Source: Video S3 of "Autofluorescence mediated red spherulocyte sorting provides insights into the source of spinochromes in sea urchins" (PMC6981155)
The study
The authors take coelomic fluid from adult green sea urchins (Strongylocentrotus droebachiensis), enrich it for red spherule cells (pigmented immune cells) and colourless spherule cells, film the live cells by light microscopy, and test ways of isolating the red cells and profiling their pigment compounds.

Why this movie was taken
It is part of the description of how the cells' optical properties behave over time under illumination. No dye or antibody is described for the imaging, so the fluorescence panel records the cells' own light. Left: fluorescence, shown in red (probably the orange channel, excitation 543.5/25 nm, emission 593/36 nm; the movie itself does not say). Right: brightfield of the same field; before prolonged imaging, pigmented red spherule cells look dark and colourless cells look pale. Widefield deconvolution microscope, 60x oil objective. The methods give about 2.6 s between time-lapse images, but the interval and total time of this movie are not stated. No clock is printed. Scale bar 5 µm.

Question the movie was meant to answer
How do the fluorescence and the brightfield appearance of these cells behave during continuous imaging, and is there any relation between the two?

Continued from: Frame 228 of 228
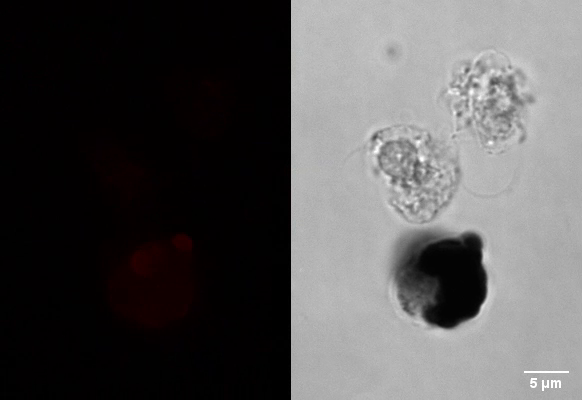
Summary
Red spherule cells store naphthoquinone pigment in spherules, so densely packed that it absorbs strongly yet fluoresces weakly. Over the movie three such cells lose pigment on separate schedules. Times are frame numbers, because the interval is unstated.

The middle cell brightens more than fivefold by frame 11, saturates, and probably ruptures at 24: its smooth outline breaks, haze fills the field for one image, and by 25 the cell has dimmed. Its spherules outlast the membrane, brighten as they turn translucent, and empty singly or in small groups until 173. The uppermost cell brightens, most of its spherules appear to merge into a grey, rounded interior by 49, and it bursts at 50 with the same one-image haze. The lowest cell stays black but releases emitter in abrupt pulses (69, 72, 96, 117, 120, 139–141), raises a clear blister from the 70s and fills it. A resistant spherule empties at 147, absorbing pigment greys the blister by 176, exposed spherules clear at 199, and the blister leaks and vents at 216–218. By 228 its envelope has collapsed onto a store that is still largely black.

Pigment probably leaves spherules first and the cell second, once its membrane fails; spherules still closed at rupture empty later, straight into the medium.

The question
The movie answers this partly. Fluorescence is transient: it starts low, rises within each cell at a different time, and falls. Brightfield darkness is lost mostly in one direction, nearly completely in two cells and partially in the third. The two are related, but not as simple opposites. Emission rises before or during clearing (11, 24–49, 147), while translucent spherules can still glow strongly (116). At rupture soluble emission leaves with whatever absorbance is dissolved: both at 50 and 217, but emission almost alone at 24–25, when pigment was still in spherules. The blackest material stays dim throughout, and cleared remnants are nearly non-fluorescent (228).

Saturation and focus changes prevent full quantification. Display scaling does not explain the haze at 24 and 50, because other structures keep their brightness. In a companion movie of one cell, spherules also brighten before a field-wide flash, after which they separate and disappear. Without an unilluminated control, the movie cannot show that light causes the changes or separate dequenching from photochemistry; echinochrome A is known to oxidise in aerated solution (PMC7587531).

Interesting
1. Spherules empty individually while close neighbours stay bright, often with a cloud or flare lasting one or two images (54, 75, 77, 119, 141). Each may have its own failure threshold, set by pigment load or membrane damage; light-driven damage to pigment-loaded granule membranes is known in retinal cells (PMC4510924). I am confident of the asynchrony, less of the cause. Test: illuminate single spherules at graded doses, with a membrane dye, an oxidant scavenger and dark controls.

2. The lowest cell's blister holds emitter for many frames, swells, and shrinks as it loses pigment (141–218), while clouds from the middle cell, already ruptured at 24, disappear within about a frame. Plasma-membrane integrity may therefore decide whether pigment is held or released. Retention is clear; osmotic swelling is only probable. Test: vary osmolarity and add an impermeant dye to time membrane failure.

3. The middle cell's round granular body lies roughly where its glow was first strongest, turns dim after rupture, and keeps a faintly fluorescent rim after nearby spherules empty (116–147). It may be the nucleus, filled with dissolved emitter and then left with bound pigment; my confidence is low to moderate. Test: add a far-red DNA dye and measure emission spectra of the rim and of purified pigment mixed with nuclei.

